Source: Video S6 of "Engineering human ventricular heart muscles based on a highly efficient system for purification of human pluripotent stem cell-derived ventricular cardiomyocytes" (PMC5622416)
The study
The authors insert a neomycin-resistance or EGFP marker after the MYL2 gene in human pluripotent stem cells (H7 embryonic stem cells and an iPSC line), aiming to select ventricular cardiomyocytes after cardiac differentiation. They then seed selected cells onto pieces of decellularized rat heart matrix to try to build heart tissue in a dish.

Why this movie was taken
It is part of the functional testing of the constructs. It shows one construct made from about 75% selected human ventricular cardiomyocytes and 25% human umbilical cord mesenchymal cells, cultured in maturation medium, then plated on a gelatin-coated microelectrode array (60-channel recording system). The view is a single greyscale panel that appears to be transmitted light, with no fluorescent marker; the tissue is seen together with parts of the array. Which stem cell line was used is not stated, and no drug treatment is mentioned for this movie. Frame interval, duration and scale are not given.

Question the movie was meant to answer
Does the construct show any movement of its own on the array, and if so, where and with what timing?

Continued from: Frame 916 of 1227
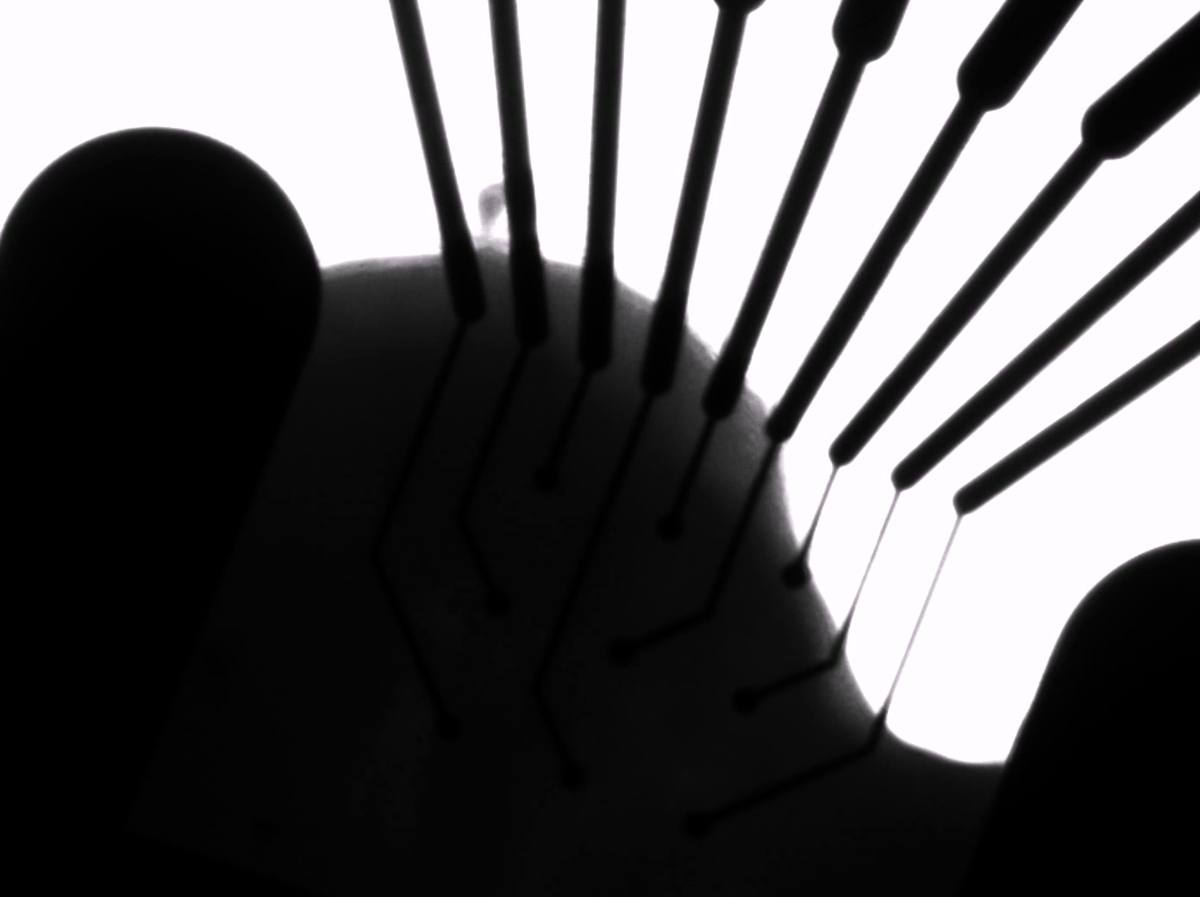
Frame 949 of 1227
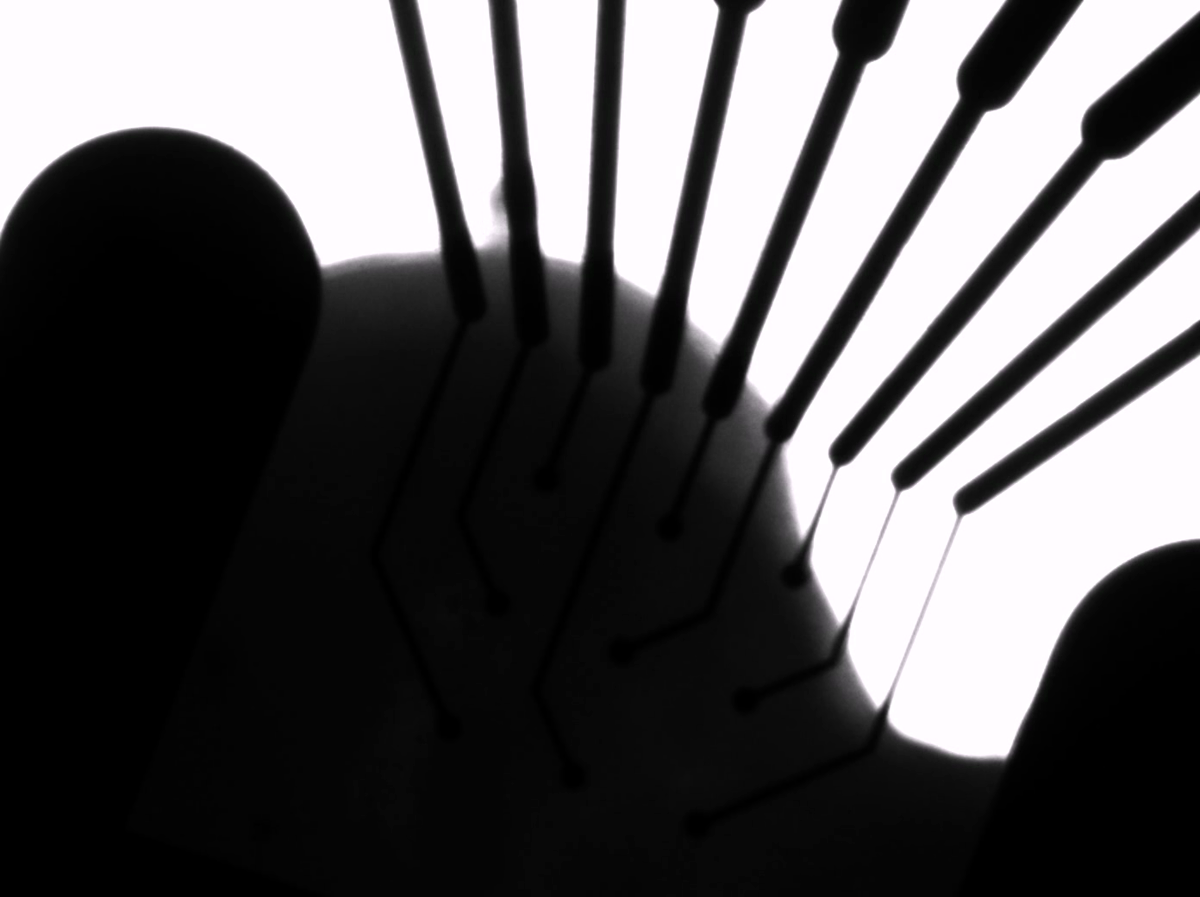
The muscle contracts again, earlier than I forecast. In the exposure that begins by frame 949 it shows the signature of the earlier beats: the wisp has swung behind its electrode lead, the upper margin and flank have moved outward, the concave margin by the far hold-down has advanced into the open space and the rim has lost its grain. Each edge goes almost as far as at frame 664, with the lower flank slightly less displaced, so much the same mass is probably shortening with similar force, though the site of origin stays hidden.

The contraction appears about 285 frames, or nine exposures, after the previous one, against eleven for the interval before. With about one exposure of uncertainty on each, the rhythm is probably, but not certainly, uneven. The few cells driving the tissue may reach threshold at variable times, or different sites may take the lead; outline cannot separate these. Relaxation of this beat has yet to be seen.

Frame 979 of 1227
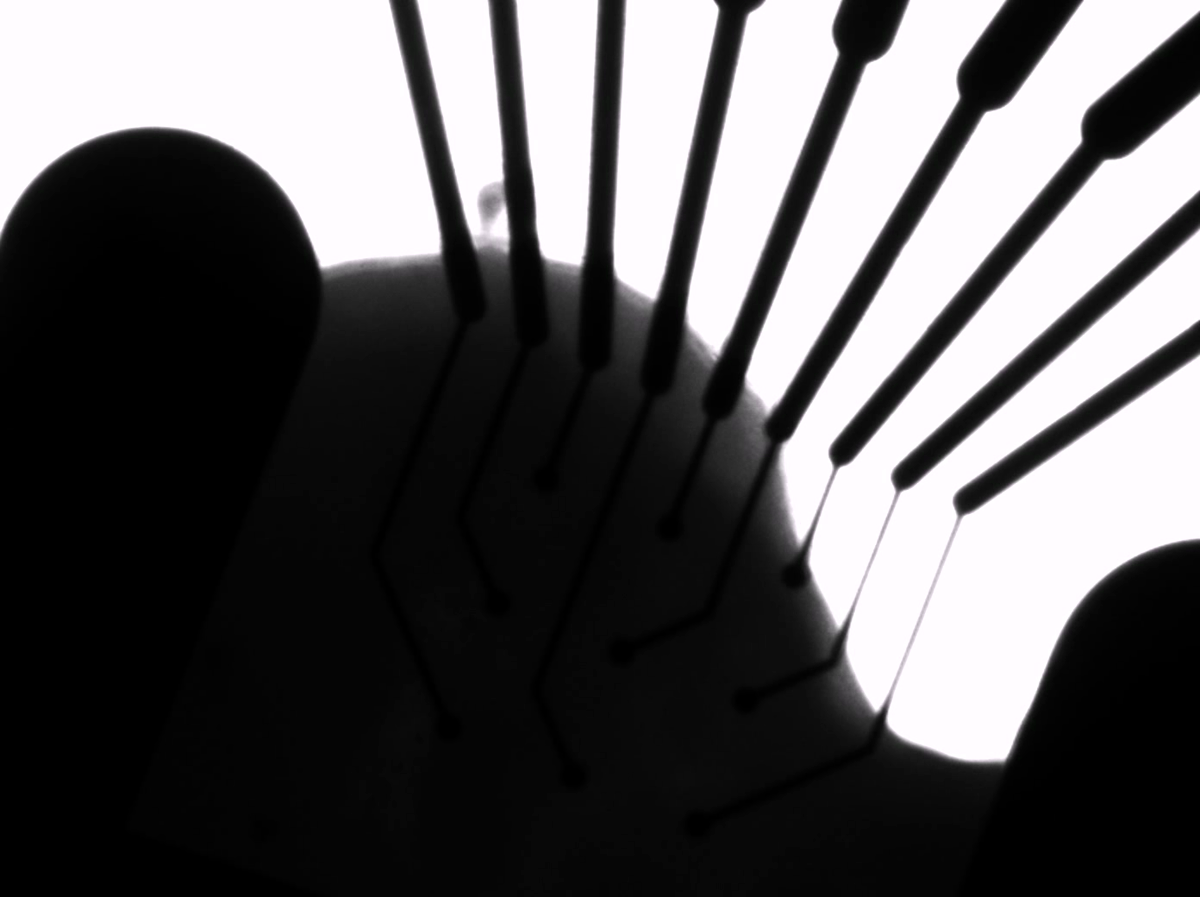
The muscle relaxes from this beat in the order seen before. At frame 979 the wisp is out on its stalk and the upper margin has recovered about nine tenths of its displacement, while the flank keeps around 30% and the concave margin by the far hold-down about a third. The rim has regained most of its grain. Calcium is probably being cleared and cross-bridges are detaching, with the lower tissue or its matrix slower to recoil. The contracted exposure is merely repeated from frame 949 until this one, so the apparent hold says nothing about the length of the action potential or of the force.

The beat followed a somewhat shorter pause, yet its displacement is close to that at frame 664. The sarcoplasmic reticulum has therefore probably had time to refill, and any irregularity seems to lie in when the tissue fires rather than in how it contracts. At the two latest intervals, the next beat would not be due until after the movie ends.

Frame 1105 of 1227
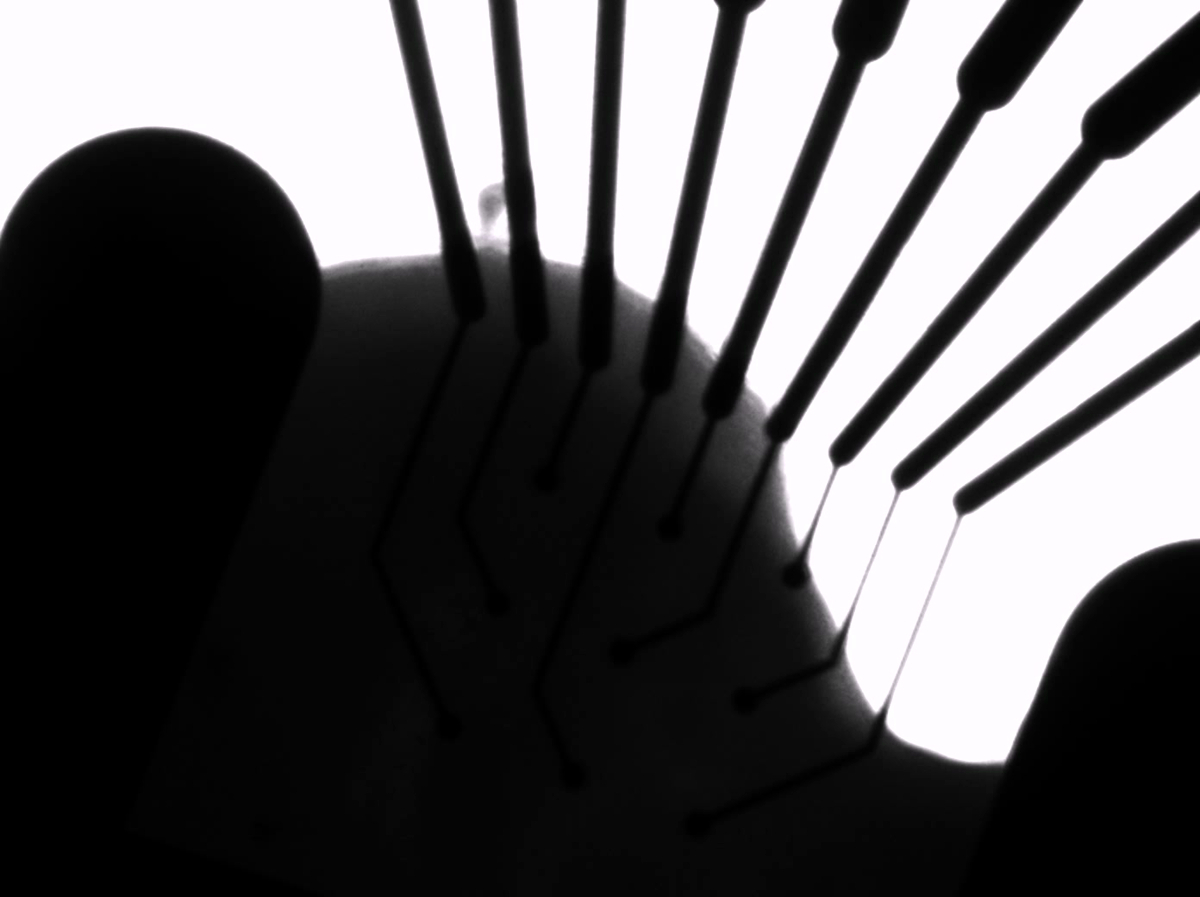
The muscle completes its relaxation, with no further twitch or after-contraction. The concave margin by the far hold-down and the flank creep inward by shrinking steps and lie very close to their resting positions by frame 1105, while the wisp keeps its exposed stalk and the rim its grain. The slow tail matches those after the earlier beats, so whatever set the timing of the last contraction has not changed how the tissue recovers; cytosolic calcium is probably low, though outline reports only force.

By frame 1105 about 156 frames have passed since the last contraction appeared, less than any interval so far, so this quiet does not test the rhythm. It does argue against clustered firing, in which one beat is soon followed by another. The decline is smooth in every exposure, so only a weak or very local twitch is likely to have been missed.

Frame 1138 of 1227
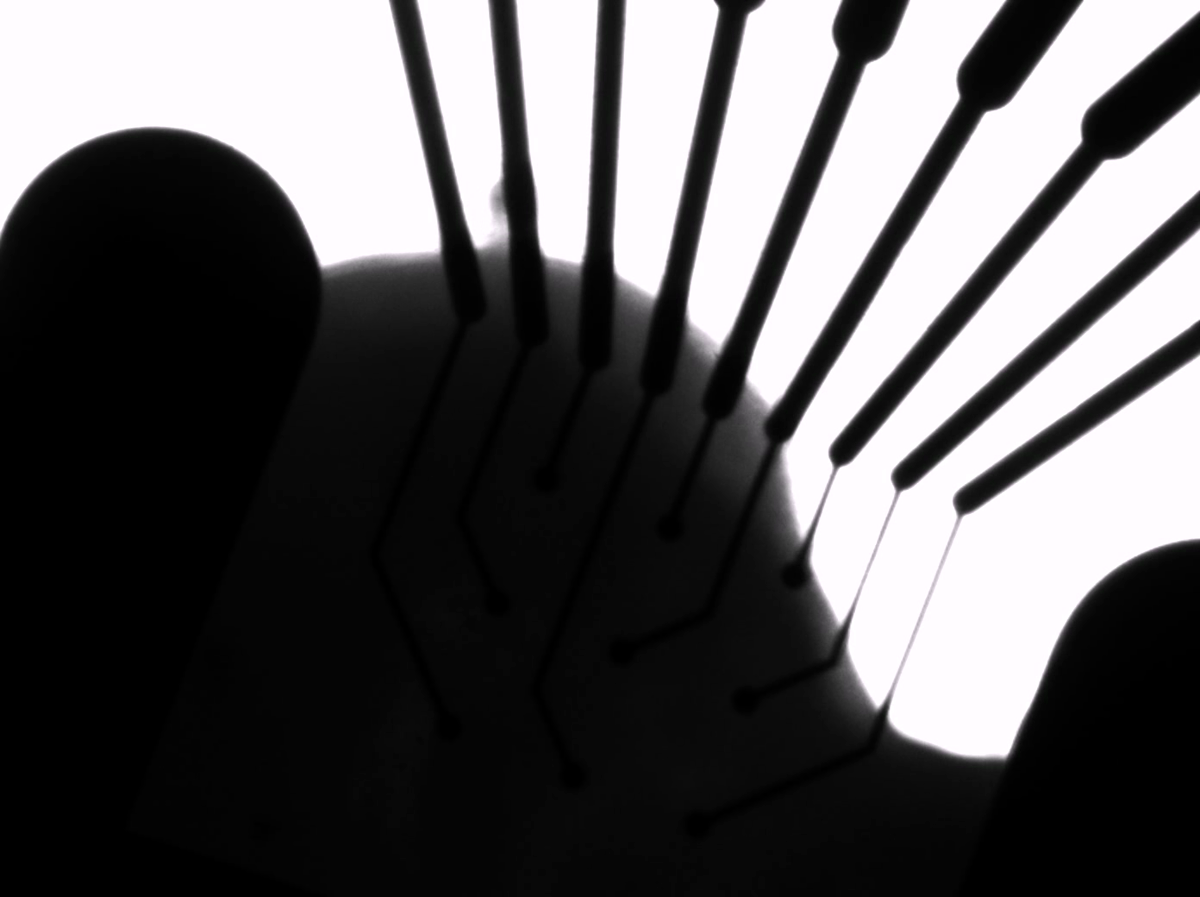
The muscle contracts again, well before I expected. It is still at rest at frame 1135, but in the exposure that begins by frame 1138 the wisp has slipped mostly behind its electrode lead, the upper margin and flank have moved outward, the concave margin by the far hold-down has advanced and the rim has lost its grain. The displacement at each edge is close to that of the last two beats, so probably the same coupled mass is shortening with similar force despite the shorter pause. A single contracted exposure cannot tell whether tension is rising, held or beginning to fall.

This beat appears about 189 frames, or six exposures, after the previous one, whereas earlier intervals were about ten, eleven and nine. Even with one exposure of uncertainty this pause is clearly shorter, so the firing is irregular. The leading cells may have drifted to threshold faster, for instance with warming or recovery from handling, or another site may have fired first. Only the last interval stands out, so a steady acceleration is not shown.

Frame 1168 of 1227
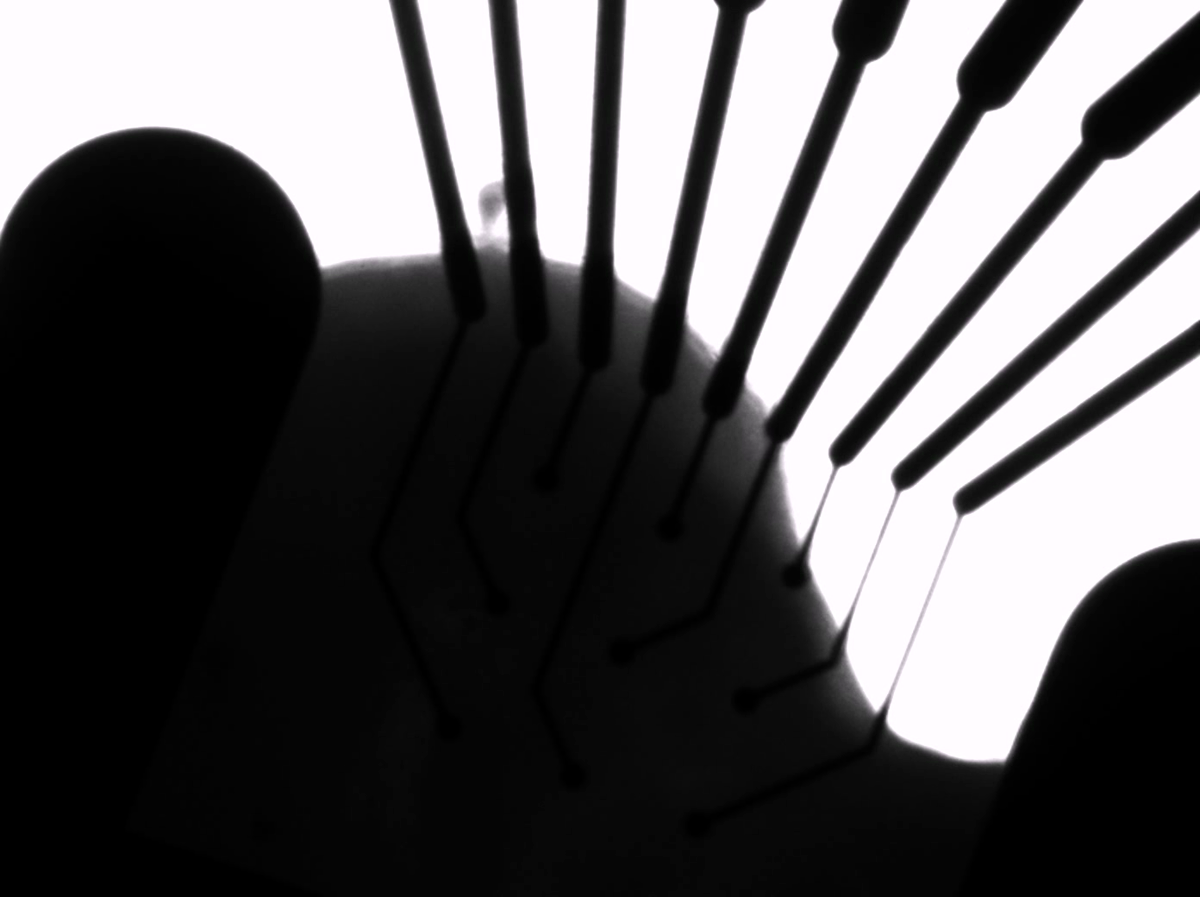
The muscle relaxes from this beat, so the movie now holds five contractions, counting the one already under way at the opening. At frame 1168 the wisp is out on its stalk and the upper margin has recovered about four fifths of its displacement, while the flank and the concave margin by the far hold-down still keep around a third of theirs. The rim has regained most of its grain. The upper margin again recovers ahead of the lower edges.

The contracted exposure is repeated until this one replaces it, so neither the length of the contraction nor the speed of recovery can be read from the frames between. As calcium falls, cross-bridges probably detach and elastic recoil restores length, with the lower tissue following more slowly.

The recovery reached so far is similar to that after the previous beat, so the shorter pause has not obviously impaired calcium clearance. Even at the shortest interval, the next beat would fall after the movie ends.

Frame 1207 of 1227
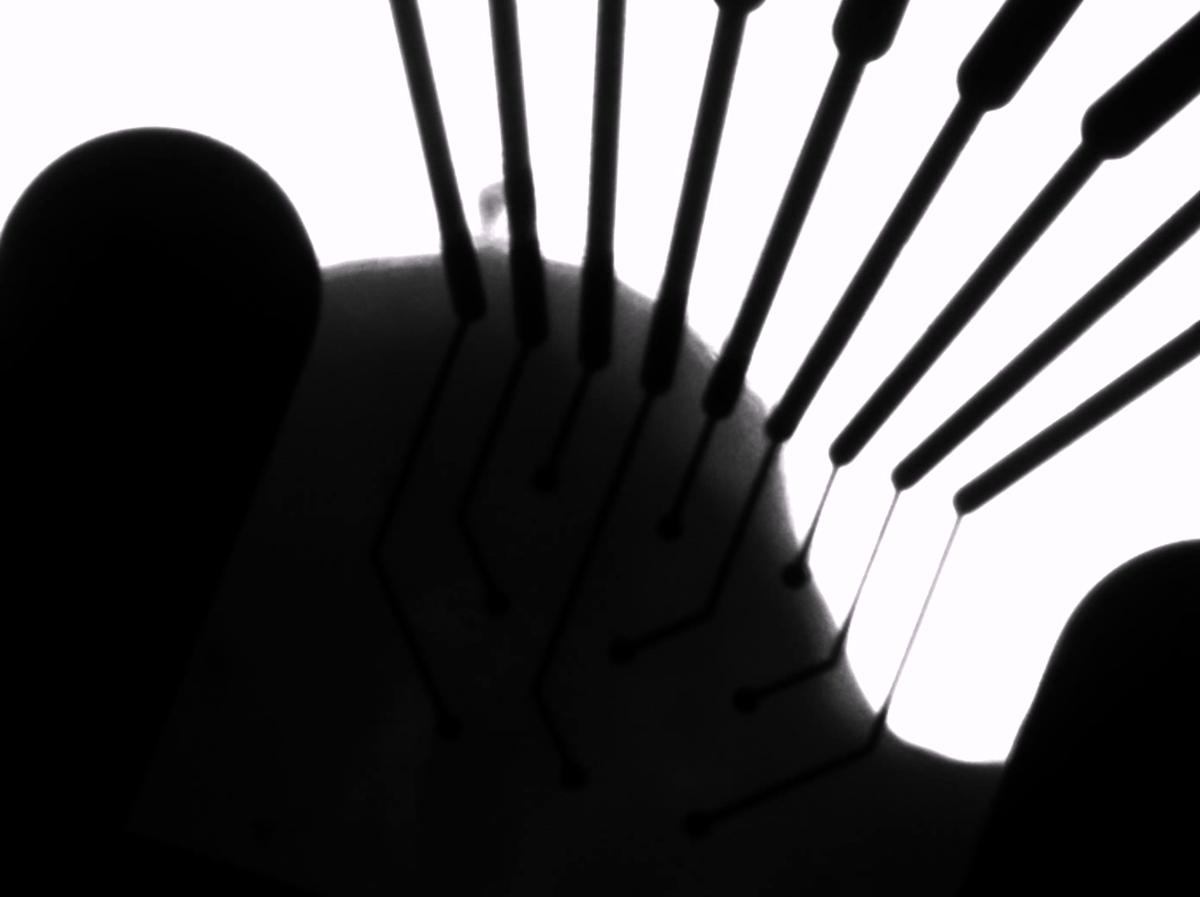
The muscle goes on relaxing and does not contract again. The concave margin by the far hold-down gives up more than half of the displacement it still held at frame 1168 and the flank draws in with it, while the wisp stays out on its stalk and the rim is sharp. A small displacement remains at the concave margin, as it did at this stage after the earlier beats, so the last of the slow tail is still to come. Cytosolic calcium is probably falling or already low, with viscous matrix perhaps setting the final pace. No after-contraction is seen, which argues against calcium overload despite the shorter pause.

With about 20 frames left, the movie shows slow, uneven, apparently spontaneous beating: five contractions, each displacing separated edges in the same way and each followed by a return toward one resting length. That supports coupled myocytes driven by an irregular pacemaker. The upper margin tends to lead, but outline cannot locate the pacemaker or separate electrical spread from mechanical pull.

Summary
Human ventricular cardiomyocytes probably generate the force in this construct, while rat matrix and mesenchymal cells carry or resist it. Presumably, calcium release follows each action potential, cross-bridges shorten the tissue, and calcium removal with elastic recoil restores its length.

The tissue rested for most of the movie and contracted five times. The first beat was already under way at the opening: the upper margin and wisp were displaced in the first picture (frame 7), the concave margin advanced in the next (frame 34), and both had returned by frame 64. The others appear at frames 316, 664, 949 and 1138. Each exposure is held for about 31 frames, so the movie contains only some 39 separate views and each later beat is seen contracted in just one.

Each time, the wisp swung behind its electrode lead, the upper margin and flank moved outward, the concave margin by the far hold-down advanced and the rim lost its grain, while electrodes stayed sharp and still. By the following exposure the wisp was back, but the concave margin kept about a fifth to two thirds of the displacement just seen and then crept back over several exposures. It reached the same resting outline after the first four beats (frames 307, 655, 916, 1105) and was still approaching it when the movie ended.

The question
The construct does move by itself, as far as can be told: no stimulus is mentioned, and it contracts and recovers repeatedly. Beats are about ten, eleven, nine and six exposures apart (roughly 310, 348, 285 and 189 frames), each uncertain by about one exposure. The last pause is clearly shorter, so the beating is slow relative to the sampling and uneven.

Movement shows all along the free edge: upper margin with its wisp, flank, and concave margin. The edges usually move within the same exposure step, consistent with coupled cells, although matrix could transmit a local pull. In the opening beat the upper margin was displaced before the concave margin, and frame 316 shows a similar bias, so shortening probably reaches the upper margin first.

The real time between exposures is unknown, so no rate, rise time or contraction length can be given. A missed beat of similar strength is unlikely, because each leaves a slow tail and no unexplained tail appears. The opaque interior hides the origin, and without electrode traces electrical spread is unproven.

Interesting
First, the last pause shortens without a clear loss of displacement. A pacemaking site may have sped up with warming or recovery from handling, or several sites may compete. The unevenness is fairly certain; a trend is not, since only one interval stands out. Long temperature-controlled array recordings, mapping the earliest site and testing a funny-current blocker, would help.

Second, the upper margin leads and recovers first, while the concave margin lags and has a slow tail. Conduction from the upper side, or softer and more viscous tissue below, could explain it. I am confident of the slow tail, moderately so of the order, which rests on few exposures. Fast imaging of voltage, calcium and displacement together would separate these.

Third, the free edges move outward, in much the same direction, while the rim loses detail. Shortening in hidden tissue may displace the visible mass bodily, or thicken or lift it. The movement is repeated; its cause is a guess. Three-dimensional strain imaging followed by sarcomere staining could test it.

